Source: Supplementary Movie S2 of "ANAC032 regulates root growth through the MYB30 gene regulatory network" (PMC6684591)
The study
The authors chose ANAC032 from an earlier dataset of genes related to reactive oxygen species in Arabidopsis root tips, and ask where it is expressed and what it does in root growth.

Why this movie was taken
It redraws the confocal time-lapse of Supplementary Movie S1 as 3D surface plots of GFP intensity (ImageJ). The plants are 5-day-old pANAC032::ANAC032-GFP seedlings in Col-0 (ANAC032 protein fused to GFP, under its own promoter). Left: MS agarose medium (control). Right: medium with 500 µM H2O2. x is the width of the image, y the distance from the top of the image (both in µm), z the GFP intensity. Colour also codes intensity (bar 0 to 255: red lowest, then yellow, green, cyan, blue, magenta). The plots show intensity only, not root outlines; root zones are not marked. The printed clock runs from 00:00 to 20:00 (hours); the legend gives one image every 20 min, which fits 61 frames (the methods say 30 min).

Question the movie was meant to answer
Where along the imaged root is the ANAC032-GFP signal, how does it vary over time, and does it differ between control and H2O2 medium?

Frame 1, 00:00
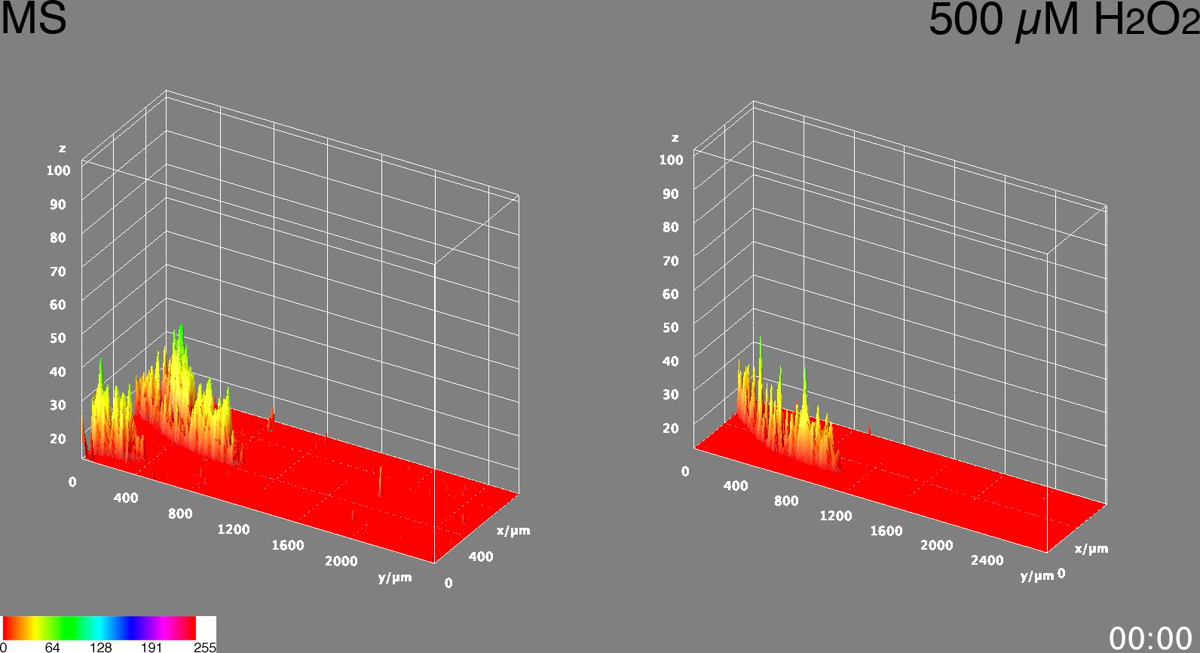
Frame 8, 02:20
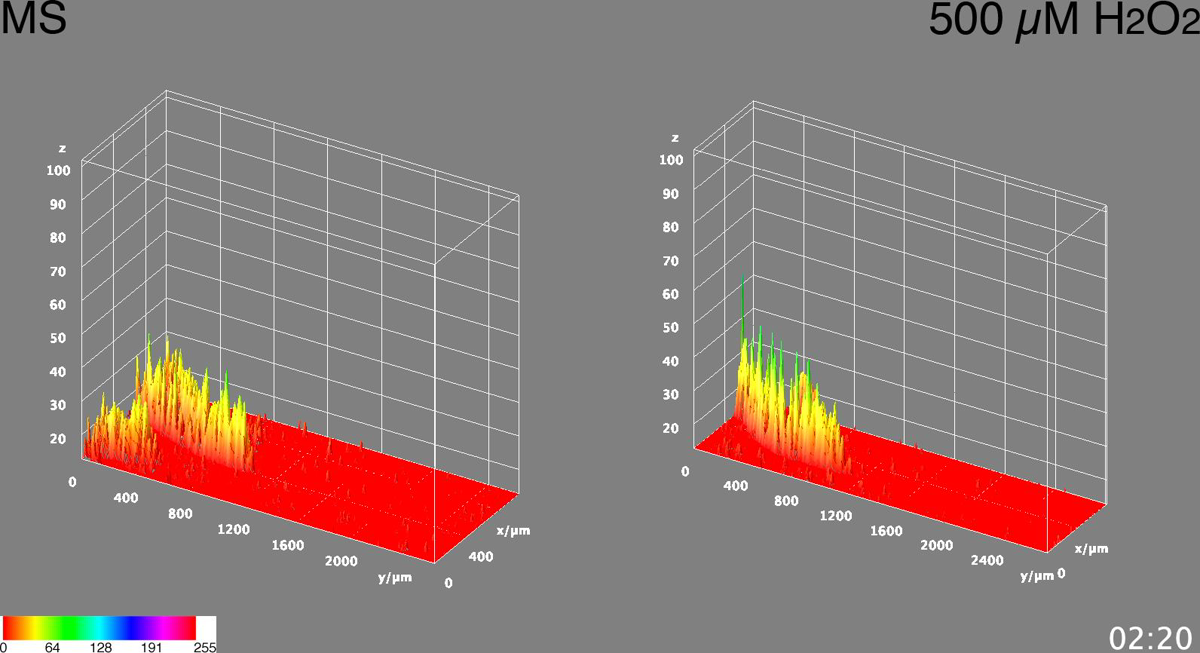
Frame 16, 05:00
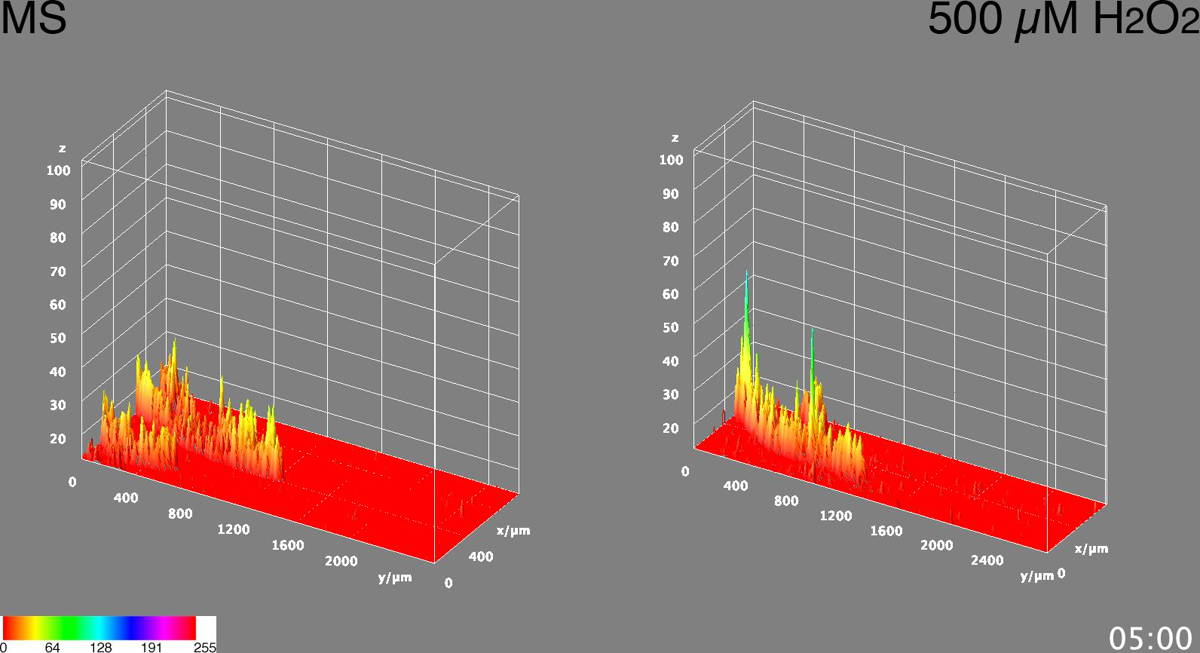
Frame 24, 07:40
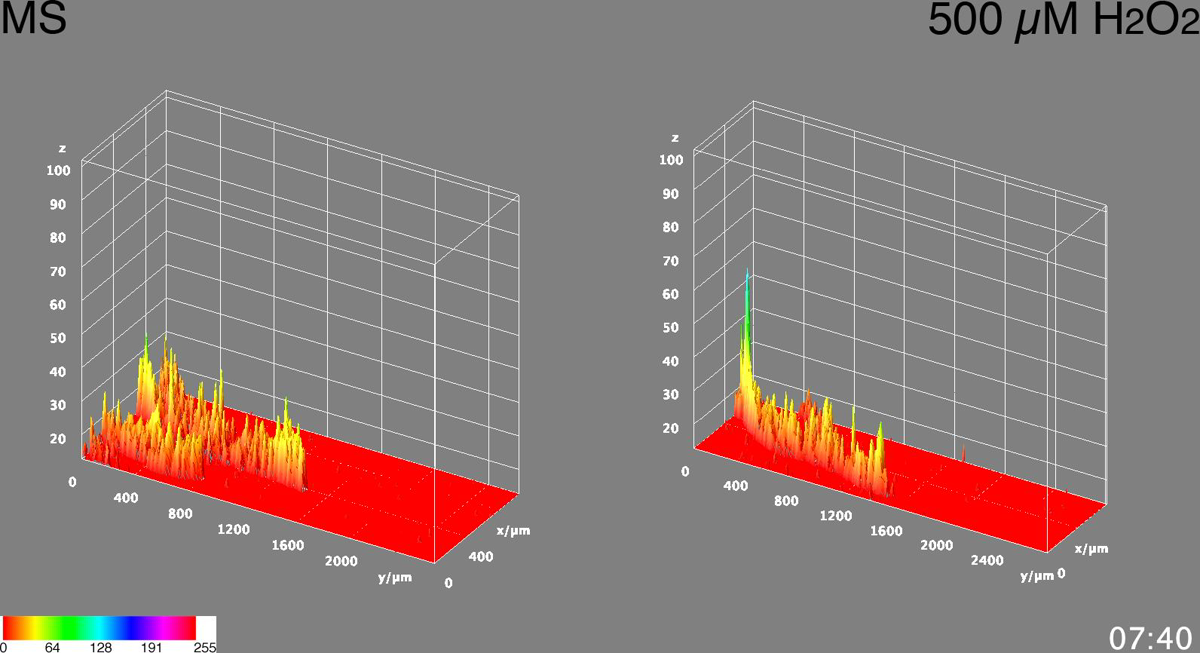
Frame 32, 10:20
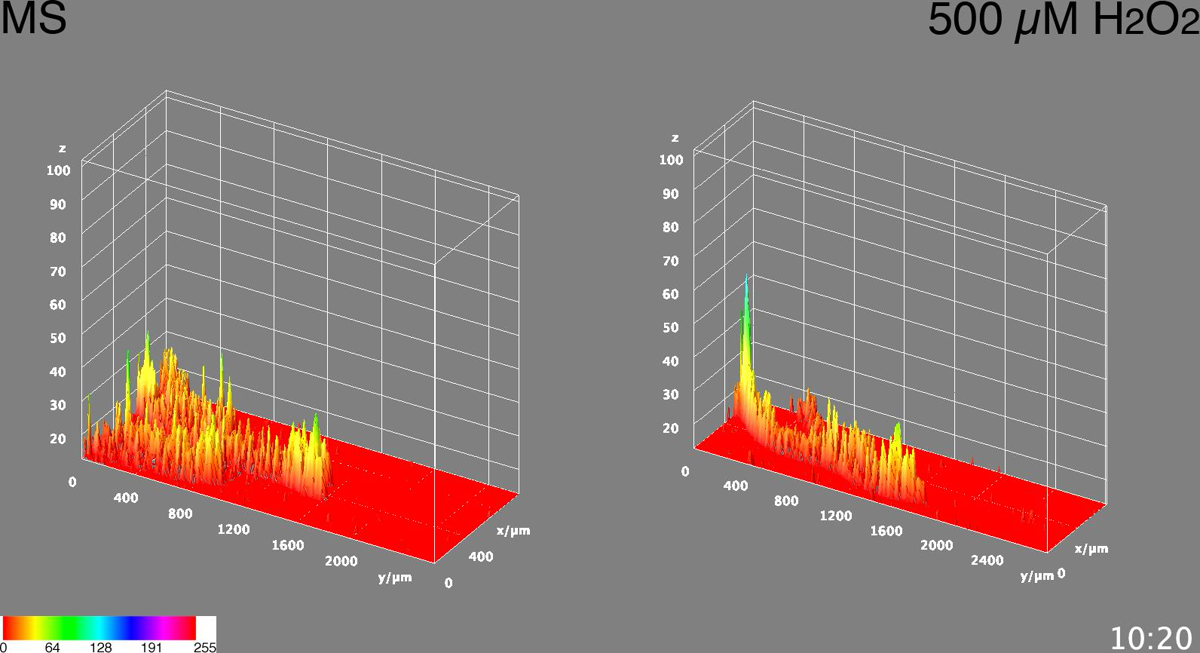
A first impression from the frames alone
The treated root starts slowly, speeds up about fourfold, then settles, while its nuclear ANAC032 comes and goes. Seen: the leading edge advances about 70 µm in the first 2 h 20 min, then about 175, 220 to 230 and 235 to 290 µm in successive 2 h 40 min intervals, about 250 µm from 10:20 to 12:20, and about 80 to 90 µm per hour after that. Its rate therefore climbs from about 30 to about 125 µm per hour and then falls by about a third. The controls look steadier after their own slow start. The slow period coincides with the first bright-nuclei bout, and the bout fades as growth accelerates. The second bout appears at peak speed, just before the slowdown. Comparing total advance hides this time course. Inference: this could be H2O2 inhibition followed by acclimation, recovery from transfer, or a link between ANAC032 and elongation. One root cannot establish a link. Tilt also distorts advance along y, although tilting out of plane would normally shorten it.

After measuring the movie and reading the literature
Slow start is shared; sprint is partly optical
The slow start of one peroxide-treated root also appears in the untreated roots of the same movie, and its peak speed is inflated by the tip leaving the imaged plane, so the smaller real speed change cannot be tied to ANAC032.

First, the limits. Only one peroxide-treated root was followed throughout, and the movie gives no depth. The tests that would settle cause (z-stacks, more roots, mutants) cannot be run here. Patch tracking through the focus loss failed, with forward and backward runs disagreeing.

The first reader's positions are right. The visible tip advances 29 µm/h at first, 127 at 10:20-12:20 and 71-84 afterwards.

The slow start is not specific to peroxide: 3 of 3 control roots measured in the same movie also begin slowly. Recovery from mounting is a natural reading, since a methods paper with the same chamber type advises at least an hour of rest. It is untested, and one result speaks against a general chamber effect: 2 of 2 wild-type roots in S3 grow fast from the start, as do the mean curves in Figs 3c and 6b. The cause may lie in the S1 session or confocal setup.

The peak is inflated. Around frames 33-36 the edge moves 20, 31, 17 and 13 px per frame, while texture 70 µm behind moves 15 and then cannot be matched. Tip GFP falls by more than half and the tip looks blurred. Real elongation happens behind the meristem and should carry it along with the tip. The simplest reading is that the tip tilted out of the plane and reappeared.

A smaller change is real. Tissue 70 µm behind the tip moves at about 91-105 µm/h in frames 22-34, then about 70-84; MS root 1 shows no such hump. The second peroxide root was also faster at 5-10 h than later, but it bends towards the image edge. So the tissue does speed up about threefold, with much of that rise shared with controls.

The link to ANAC032 is not supported. Speed and nuclear signal correlate at -0.46 in the treated root. This survives removal of the focus frames (-0.40), which counts against focus as the whole story, but falls to -0.23 without the first three hours. In MS root 1 the sign is reversed, +0.30. The second bout begins during the focus change, and the paper's layers show bright nuclei in the epidermis and few in the central plane, so plane shift may contribute. The first bout has no such excuse.

The paper names both bouts, at 1 h and 11 h, reports no speed for these roots, and finds normal root length in its T-DNA line. What remains new is one unreplicated hump.

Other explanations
H2O2 inhibition then acclimation (about 10%). For: both trackable H2O2 roots are faster at 5-10 h than later, and the second was about 115 µm/h; the long root's tissue speed rises while MS1's does not. Against: 3 of 3 MS roots share the slow start; the long root advances more in 20 h (1568 µm) than MS1 (1425), though less than MS2 by a track unreliable before 5 h.
ANAC032 brakes elongation (about 7%). For: overexpression shortens roots; speed-nuclei correlation in the treated root is -0.46, still -0.40 without the focus frames 32-38; circular-shift p about 0.03 on a similar speed series. Against: it weakens to -0.23 when the first 3 h are also dropped; it is +0.30 in MS1, with a small circular-shift p too; n=1 each; the mutant has normal root length.
Mechanical release (about 20%, compatible with the main reading): a tip held against glass or agar slips free, giving both jump and tilt. One plane cannot test it.

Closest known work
Nearest opened: PMC5498147 (passages). Same: Lab-Tek roots between agar and glass, advice to allow at least 1 h to recover from transfer, individual rates 50-250 µm/h. Differs: no H2O2 or ANAC032; the passages read show no recovery curve. What is left as new is only an unreplicated 20-30% speed hump in one treated root.
PMC6684591 (source, opened in part): two GFP bouts and slower growth on ANAC032 overexpression. Differs: no speed for these roots.
PMC3120859 (passages): metabolic adaptation on moving a root into an imaging chamber. Differs: light sheet, liquid medium.
PMC6284570 (opened; search words not found): abstract only, MYB30 and root cell elongation under ABA.
PMC8651006 (abstract in a check, not opened): step-like root growth at a barrier; bears on the mechanical rival.

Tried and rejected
S2 edge as a growth measure: noisy. Automatic tracking of MS2 jumped to MS1; its guided track is unreliable before about 5 h. Following fixed patches across frames 33-38 failed: forward and backward runs disagree and some forward patches stay almost still. Nuclear signal of the second H2O2 root fluctuates (61-292, arbitrary units) with no clear bout, but its box can include the main root. The second S3 Col-0 root was tracked only to frame 12. Lagged correlations gave no clear peak. No repeated frames or large splice step.
Changed on re-check: my earlier statement that the surge was mostly optical was too strong, since a tissue-speed hump survives; and S3, earlier judged by eye, has now been measured and speaks against a general chamber lag.

